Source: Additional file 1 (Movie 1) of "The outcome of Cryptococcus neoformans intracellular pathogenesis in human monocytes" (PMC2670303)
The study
The authors incubate human peripheral blood monocytes with the encapsulated yeast Cryptococcus neoformans and follow the cells by time-lapse microscopy, to compare the interaction with what is known from mouse macrophages.

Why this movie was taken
It is part of the basic description of live monocytes after they have taken up yeast. Monocytes from a healthy donor adhered to coverslip-bottom dishes for 6 days, then received yeast (strain H99 according to the matching figure) with an opsonin, either an anti-capsule antibody or serum; which one was used here is not stated. After about an hour at 37°C for uptake, the dish was washed and filmed. It is a single greyscale panel, apparently transmitted light, with no fluorescent marker described. The printed clock runs from 28 to 1052 min over 33 frames, so about 32 min per frame if evenly spaced (the methods give 4 min acquisition). There is no scale bar, and the stated magnification is inconsistent (10× or 40×).

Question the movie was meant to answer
What happens to the yeast and to the host monocyte over the hours after uptake, and at what pace?

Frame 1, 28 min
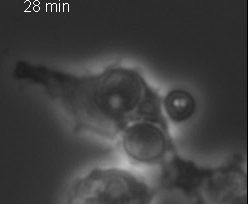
The system is a human monocyte, six days adherent and so probably macrophage-like, hosting an encapsulated yeast. The polysaccharide capsule of *Cryptococcus* normally hinders uptake, so an opsonin is added: antibody engages Fc receptors, or serum complement engages complement receptors, and actin then wraps the membrane around the yeast to seal it in a phagosome. Work in mouse macrophages shows that this compartment acidifies and fuses with lysosomes, yet the yeast can survive, bud inside, be expelled, or outlast its host. The movie asks which of these happens in a human cell, and how fast.

At 28 min the central monocyte is attached and polarized, its body drawn out into a long process away from its crowded neighbours. It appears to hold two large round bodies. The paler, smoother one at the cell's lower edge is almost perfectly circular with a thin, even, wall-like rim, so it is the better candidate for a yeast in a phagosome, though a fluid-filled vacuole could look alike. The wider one in the cell body, with uneven dark rings around a bright centre, could be the host nucleus, a vacuole or a second yeast. A smaller, dark-walled sphere with refractile contents lies just beyond the cell margin and is probably a yeast not taken up. I see no definite bud, and the host's intact outline gives no sign of lysis.

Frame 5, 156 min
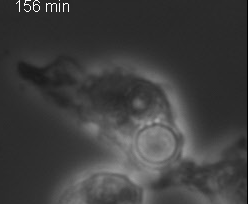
The monocyte is alive and remodelling over these two hours, shifting both of its large round bodies away from the anchored process. The process stays put, and a thin, arched membrane fold, probably an actin-driven ruffle, appears near it by 156 min. The lower body keeps nearly the same diameter, so I see no growth, and cytoplasm now appears to enclose it. Its sharper double rim could be a yeast wall or capsule inside a phagosome, or a fluid vacuole, though focus also shifted.

The body in the cell interior moves farther, by more than half the lower body's width. Its bright centre can be followed from frame to frame while its dark surround narrows, so the smaller bright-centred sphere at 156 min is this same body and not a newly taken-up yeast. A nucleus or a vacuole that changes shape as the cell remodels would fit, and so would a change of focal plane.

The outside yeast stays beside the monocyte through 124 min, shifting along its margin, then is gone at 156 min. With no intermediate stage of engulfment visible and no additional sphere inside, it probably drifted away. I see no clear budding, expulsion or host lysis.

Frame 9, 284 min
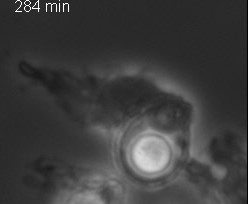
The monocyte now holds the large round body in a growing, spacious compartment. A bright, clear gap toward the cell body has opened by 188 min and then keeps about the same width through 252 min. The space grows on the opposite side instead, where the outer rim moves away from the inner sphere, from about a third of the sphere's width at 188 min to nearly half by 284 min, when a broad space nearly surrounds it. The inner sphere keeps its diameter, so the compartment swells, not its contents. This favours a yeast in a phagosome over a simple fluid vacuole, though its featureless interior leaves that open. Fluid entry, fusion with endosomes or lysosomes, or shed capsular polysaccharide drawing in water could each enlarge it; unlabelled frames cannot separate these. The sphere's brightening may partly be focus.

The host keeps its anchored process and its outline, so swelling has not led to visible lysis or expulsion. A free yeast-like sphere sits by the upper margin at 188 and 220 min, then vanishes without a visible engulfment step. It has the same width and the same paired bright spots as the earlier outside yeast, so it is probably that cell, which had only moved around the host.

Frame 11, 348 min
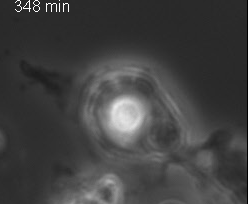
The monocyte gives up its elongated, spread shape and rounds up around its cargo. It is still drawn out along its process at 316 min, so most of the collapse happens within the next 32 min. By 348 min the cell body is a compact dome with layered edges, and the large bright sphere has moved from the lower margin to near its centre. The process tip stays in place, apparently stuck to the substrate, while the cytoplasm joining it to the body has withdrawn or thinned beyond detection.

Actomyosin contraction with loss of adhesion would probably produce this. Stress from the swollen compartment, early host death or a reversible motile retraction could each drive it. The retained outline argues against overt lysis, and the sphere remains within the host, so nothing has been expelled.

The clear zone did not obviously widen further by 316 min, and attached capsule could account for part of it. A pale lobe below the sphere at 348 min might be a bud, but blur is equally likely.

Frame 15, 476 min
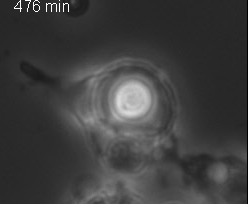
The monocyte recovers its drawn-out shape while still carrying the yeast-like sphere, so the rounding at 348 min was not a terminal collapse. By 380 min its cytoplasm again tapers to the anchored process and stays that way through 476 min. I called this a withdrawal; it was reversible, or partly an effect of focus. Renewed shape control, probably through actin and adhesion, argues against early host death.

The sphere now looks more like an encapsulated yeast, with a sharp wall-like rim and a concentric pale zone that could be capsule, phagosomal fluid or both. It does not enlarge. The pale lobe at 348 min has not become a bud, so it was probably blur.

A granular, rounded body beside it, perhaps the host nucleus or a second compartment, shifts along the lower side of the sphere, mostly between 444 and 476 min. The space around the yeast fills much of the cell body, leaving cytoplasm at its margins. I see no expulsion or lysis.

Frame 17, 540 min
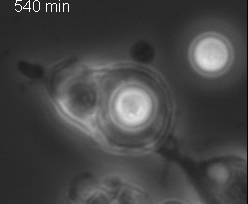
The monocyte rearranges itself around its yeast compartment, which stays put. The granular body slides along the compartment's rim, from below it at 476 min to the side facing the anchored process by 540 min, and cytoplasm gathers there with it. A rounded lower lobe, still bulging at 508 min, is gone by 540 min as a new curved edge, probably a ruffle, reaches the process. Such coordinated movement suggests a working actin and microtubule system in a living host. The body's size and texture fit a displaced nucleus, though a second compartment remains possible.

A free sphere beyond the host, visible from 508 min, resembles the internal one in size, bright centre and narrow pale rim. This strengthens the case that the cargo is a yeast; the rim probably belongs to it as wall, capsule or optical halo, and the wider space to the phagosome. Because both are present together, the free sphere is not the expelled cargo. The internal yeast neither grows nor buds visibly. Smaller dark spheres also come and go; the one touching the margin at 540 min is not visibly engulfed.

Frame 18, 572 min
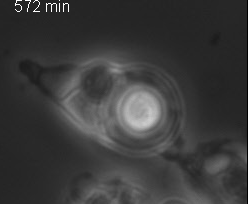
The monocyte stretches between its anchor and its cargo. Near the anchored process, the curved ruffle-like edge gives way to a thin triangular sheet bordered by two dark strands that meet at the tip, while the yeast and the compartment's far edge shift together, slightly away from it. Actin-driven spreading under tension from adhesions at the tip would probably do this. The yeast and its surrounding space moving together supports a single enclosed compartment, and the yeast's diameter is unchanged, with no visible bud.

The granular body seems to slide along the compartment to the upper margin, where the membrane bulges over it, as expected of a mobile nucleus pushed aside by a large phagosome. The small dark sphere that touched this margin is gone, so its uptake is an alternative, but the body inside looks larger and no engulfment is seen.

The free yeast has also gone, and no second similar yeast appears inside, so it probably drifted off. I see no expulsion or lysis.

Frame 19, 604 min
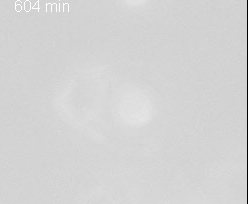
The monocyte probably still holds its yeast and keeps its shape at 604 min. The sphere sits beside the tapered outline of the cell body, at about the same diameter and with no visible bud, although a small one would be lost in this frame. The whole field is washed out, neighbours included, so the faded host is not evidence of lysis. A blunt, tapered margin with granular cytoplasm behind it can still be made out, which argues against rupture, although subtler permeabilization cannot be excluded.

The yeast lies slightly nearer the process than before, by roughly a sixth of its width, while the crowded neighbours keep their places, so this is not stage shift. The monocyte has probably drawn its cargo back by renewed actomyosin traction, or the yeast has moved within a roomy phagosome. The dark strands, the anchor and the compartment's outer rim cannot be resolved, so I cannot tell whether the phagosome swelled or the adhesion held. A faint darker area near the blunt edge may be the granular body.

A round body enters at the top of the field, possibly another free yeast; with the internal sphere still present, it is not the expelled cargo.

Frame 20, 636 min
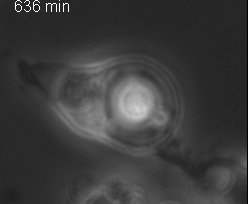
The monocyte has survived the washed-out interval with its phagosome closed, and its yeast may now be starting to bud. At 636 min the host again shows a continuous outline and an anchored, tapered process, with granular cytoplasm packed between that process and the compartment. This makes permeabilization or death during the washed-out interval unlikely.

A small, bright-rimmed round body, nearly half the yeast's width, now touches the yeast on the side away from the process, within the compartment. I did not see it at 572 min, and 604 min was too faint to show it. A new bud would fit: *Cryptococcus* pushes out a daughter at one site on its wall, and in mouse macrophages it buds inside phagosomes. A host vesicle or a fold of the phagosome membrane could look the same; steady growth while attached would favour a bud.

The mother yeast is not clearly larger; its glare blurs its edge. The free round body at the top has gone, with no sign of uptake.

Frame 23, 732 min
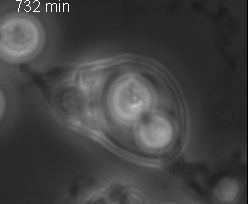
The yeast is budding inside the living monocyte. The small body first seen at 636 min stays at one site on its wall and grows from nearly half to roughly four-fifths of the mother's width by 732 min, so I can now drop the vesicle, membrane-fold and fluid-vacuole alternatives. The bud already reaches about seven-tenths by 668 min and nearly four-fifths by 700 min, then widens little, so its growth in both width and estimated volume is slowing. The mother stays about the same size, as expected when new wall and membrane are directed into the bud. A dark, narrow junction persists between them, so separation is not evident.

The phagosome and host margin bulge along the mother–bud axis, probably stretched by the growing daughter. The granular body, now a clearer round outline that fits a nucleus, shifts low and then back toward the anchored process. That process narrows to a forked strand by 700 min but holds. A free yeast-like sphere with a pale halo arrives near its tip by 732 min, without visible uptake. I see no lysis or expulsion.

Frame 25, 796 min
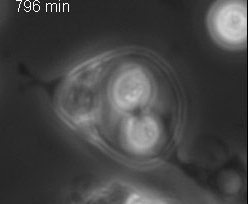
The daughter yeast is now close to its mother's width, and the pair behaves as one unit inside the phagosome. The bud was about four-fifths as wide at 732 min and is roughly nine-tenths by 796 min, so growth is levelling off, as expected late in a budding cycle. The pair swings within the compartment, mostly after 764 min. The dark junction persists, so the cells are probably still joined, although shared capsule could hold separated cells together.

The monocyte rounds up around them. Its blunt end draws in, and the triangular sheet still present at 764 min thins to a forked strand by 796 min, though the tip stays anchored. Actomyosin contraction would do this; stretching by the larger cargo may contribute. Cytoplasm and the probable nucleus are packed into a crescent facing the strand. The pair's turning may reflect this reshaping or simply a roomy, fluid-filled phagosome.

The host margin remains continuous, with no visible lysis. A free yeast appears on the opposite side at 796 min, but both internal cells remain, so it is not expelled cargo.

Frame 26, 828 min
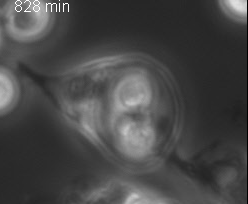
The monocyte spreads back toward its anchor, so the rounding at 796 min was another reversible contraction. The blunt end has drawn out again into a tapered sheet, and the forked strand has become a broader process running to the same tip. Renewed actin-driven protrusion along an adhesion that never let go would probably do this. Cytoplasm that was packed into a crescent now spreads into the taper, and the probable nucleus is harder to outline within it.

The two yeasts are now about equal in width, consistent with a nearly full-grown daughter. The spacing between their centres is unchanged and they turn only slightly, so they still behave as a pair. The dark junction looks wider and less crisp, which could mean that the septum is splitting, but focus has changed too. Small bright lobes beside it on the lower cell could be new buds, internal granules or blur.

The phagosome and host margin remain intact. More free yeasts gather near the process tip, with no visible uptake.

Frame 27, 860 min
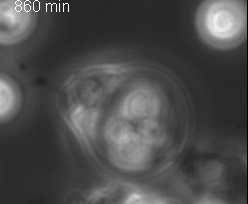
The yeasts have probably started a second round of budding inside the still-intact phagosome. The lobes I could not interpret at 828 min now appear as two rounded bodies, one on each side of the dark junction, each roughly half to four-fifths as wide as the older cells. New buds would fit, growing as fast as the first bud did early on; *Cryptococcus* can bud again near an earlier site. Which cell made which bud is unclear, and part of their sudden clarity may come from the cluster's turning or a focus change. The two older cells keep their spacing, perhaps held together by capsule.

The monocyte rounds up again, this time more completely. Its tapered sheet is now a blunt edge, and only dark fragments mark the former process, so the anchor has probably given way or thinned beyond detection. The body shifts away from it, with the probable nucleus and cytoplasm packed into a crescent. Contraction, cargo pressure or failing adhesion could each contribute; the continuous margin shows no lysis or expulsion.

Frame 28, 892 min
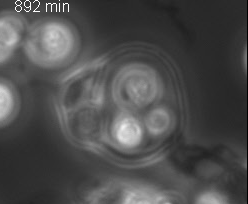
The yeast cluster has loosened inside the phagosome, so at least some of its cells are probably separate or held only by soft capsule. The tight group around a dark junction at 860 min is now three profiles with gaps between them: a large ringed one and two smaller ones, one much brighter, probably at another height. The large profile contains a second, off-centre round outline, so the fourth cell may lie above or below it. Septum splitting, with turning in a fluid-filled compartment, would explain this; focus also changed, so I cannot pair each cell with its earlier position.

The living monocyte keeps a continuous margin. Its cytoplasm forms a lobe beside the bulging phagosome, with the probable nucleus lower and a dark, clear area above that could be a new vacuole. A faint strand still runs toward the old anchor, weakening my suggestion that it gave way.

A free yeast, apparently with an overlapping or budding partner, now lies beside the host. I see no expulsion, but with the fourth internal cell uncertain I cannot exclude it.

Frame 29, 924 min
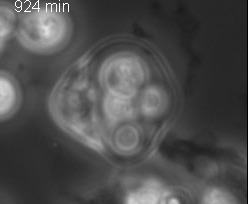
All four yeasts are still inside the monocyte, so the missing cell at 892 min was probably hidden behind another, and the expulsion I could not exclude then did not happen. At 924 min a large yeast partly overlaps a second cell, with two smaller, separately ringed cells beside and below them. The smaller pair is not clearly larger, so this interval shows rearrangement more than growth. Their wider spacing supports separation from their mothers, though soft capsule could still link them. The dark patch and granular material in the large yeast could be its own vacuole and cytoplasm, so the inner outline I suggested was the fourth cell is ambiguous.

The monocyte pushes its cytoplasmic lobe out into a broader, blunt taper, while the phagosome stays enclosed by a continuous margin. Its cytoplasm is now coarsely granular, and both the possible vacuole and the nuclear outline are lost. Organelle movement, a focus change or early stress could explain this; I see no lysis.

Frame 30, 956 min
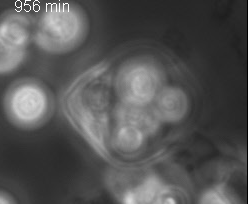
The monocyte shifts sideways with its whole cargo, so host and phagosome still behave as one intact unit. Its tapered end, its far margin and the upper yeasts all move away from the old anchor side, while the lowest yeast and the crowded neighbours below hardly move, so this is probably more than stage drift. Traction or a loosened attachment could each let the cell lean this way; fluid flow is possible too, because nearby free yeasts move in the same direction.

All four yeasts remain inside. The lowest sits closer to the granular one, which suggests loose cells or cells linked only by soft capsule. The side yeast looks wider, but defocus prevents me from calling that growth, and I see no new bud.

The cytoplasmic lobe has a sharper taper, and a round outline, probably the nucleus, is visible again. This weakens my suggestion of early stress at 924 min. The far margin is faint, but I see no lysis or expulsion. A free yeast now lies closer to the tip without visible uptake.

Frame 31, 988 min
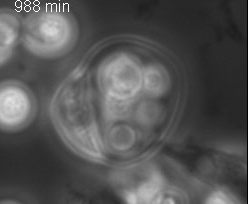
The monocyte rounds up again around its yeasts. Its sharp taper becomes a smooth arc by 988 min, and a continuous double margin now encircles the cell. Actomyosin contraction with weaker adhesion would fit, as would early swelling, but overall width barely changes. Cytoplasm remains in a granular crescent, where the probable nucleus has lost its clear outline; mottling could mean stress, or just a new focal plane. I see no lysis or expulsion.

Inside, a fifth, paler round profile lies between the side yeast and the lowest one. At about two-thirds of the largest yeast's width, it is probably a bud or cell formerly hidden behind a neighbour, rather than one grown wholly within 32 min. The side yeast now nestles against the largest, whose overlapping outlines might conceal another cell. The cluster is still loose.

The host drifts back toward its old anchor side alongside free yeasts, while the crowded neighbours stay put. Passive movement of a weakly attached cell now seems likelier than the traction I offered at 956 min.

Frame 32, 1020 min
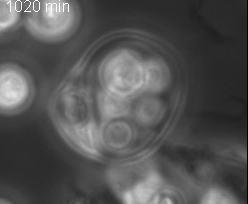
The yeasts remain packed inside a phagosome that the living monocyte keeps closed. The pale fifth profile is now a distinct rounded body with a brighter centre, which supports a yeast cell or large bud over blur; its sharper contrast is probably turning or focus rather than sudden growth. The lowest yeast appears slightly wider and sits a little closer to the cytoplasm, but one interval with changing focus cannot establish growth. The grainy profile between it and the largest yeast is in the place of the partly hidden fourth cell followed since 924 min, so it does not raise the count beyond five, although overlap could still hide another.

The host's double margin stays continuous. Its arc straightens above the cytoplasmic crescent, where a rounded outline, probably the nucleus, is visible again, so its loss at 988 min was probably focus rather than stress. Free yeasts beside the host move much farther than the host does, which suggests it is still held by some adhesion and weakens my passive-drift explanation. I see no lysis, expulsion or new uptake.

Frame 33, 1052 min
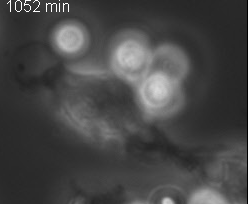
The yeasts have probably left the monocyte: expulsion is the best reading of this abrupt change, and the host more likely respread than burst. At 1020 min a continuous double margin enclosed the yeasts and cytoplasm together. By 1052 min that enclosure is gone, and four ringed profiles, two bright and two paler ones partly behind them, lie clustered beside an elongated, granular host body. They stay grouped, probably through soft capsule or a remnant of the compartment; a faint arc beyond them could be membrane or a defocus halo.

The host again reaches its old anchor point with a dark process, which could not be seen from 892 through 1020 min, and the rounded outline beside it resembles the arched ruffle at 156 min. A living cell that spreads again after losing its cargo would do this. In macrophage-like cells, phagosomes fuse with the surface and release yeasts without killing the host, and such expulsion also occurs in primary human cells (PMC2920849). The lost nuclear outline leaves rupture possible, the rounded outline could instead be a bleb, and changed focus may help the process reappear, so host survival is likely but unproven. Exit took at most 32 min, after roughly seven hours of intracellular budding. Defocus hides some cells, and I cannot exclude one or more yeasts remaining inside.

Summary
A human monocyte takes up an opsonized, encapsulated yeast and encloses it in a phagosome, where host containment competes with yeast growth. Here the monocyte probably carried one yeast from the start (28 min), though the cargo's identity was clear only later. Between 188 and 284 min a wide space opened around it while the yeast kept its size. The host stayed anchored, ruffled its edge, and rounded and respread around its cargo, as expected of a working actin cytoskeleton.

The yeast showed no visible bud through 572 min. A bud nearly half the mother's width was first seen at 636 min, reached about four-fifths by 700–732 min, and was nearly equal by 828 min. Two more probable buds were visible by 860 min, giving four yeasts, still inside at 924 min, and a probable fifth profile by 988–1020 min. The enclosing margin remained continuous through 1020 min. By 1052 min it was gone, and a cluster of at least four yeast profiles lay beside an elongated, granular host that again had a process at its old anchor point, probably after expulsion, with rupture not excluded.

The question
The movie answers partly. It shows clearly that the yeast survives and buds inside a human monocyte that remains intact for hours (636, 732 and 924 min). The pace is slow at first: no bud for over nine hours on the printed clock, then nearly full growth of a daughter in about three hours and probable new buds by about 828–860 min. Comparing 1020 with 1052 min makes yeast exit within 32 min likely. The reappearing process favours expulsion by a living host over lysis, but the final frame is defocused and the movie ends there, so host survival is unproven. The exact yeast count is uncertain, and one cell cannot give the frequency of each outcome.

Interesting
1. The first bud appears late, but the probable second round follows within about 190–290 min. The yeast may need to adapt to the phagosome, or host restraint may weaken. I am confident of the first delay, less of the second interval. Tracking many yeasts inside and outside hosts, with a phagosomal pH reporter, would test this.

2. The phagosome appears to become spacious hours before budding, so daughters do not cause the initial swelling. Fluid entry, vesicle fusion or shed capsule could. I am moderately sure, since attached capsule may occupy part of the space. Labelled capsule, LAMP1, a fluid tracer and an acapsular mutant would separate these.

3. The monocyte rounds at 348, 796, 860 and 988 min, usually respreading, and last rounds about an hour before the probable exit. Contraction might help eject yeasts or merely reflect cargo load. In mouse macrophage-like cells, however, actin assembly around the phagosome seems to hold expulsion back (PMC2920849), so host actin could work in either direction. The shape changes are fairly certain; the link to exit is speculative. Actin and membrane-integrity reporters, myosin inhibition and inert beads of similar size would test it.

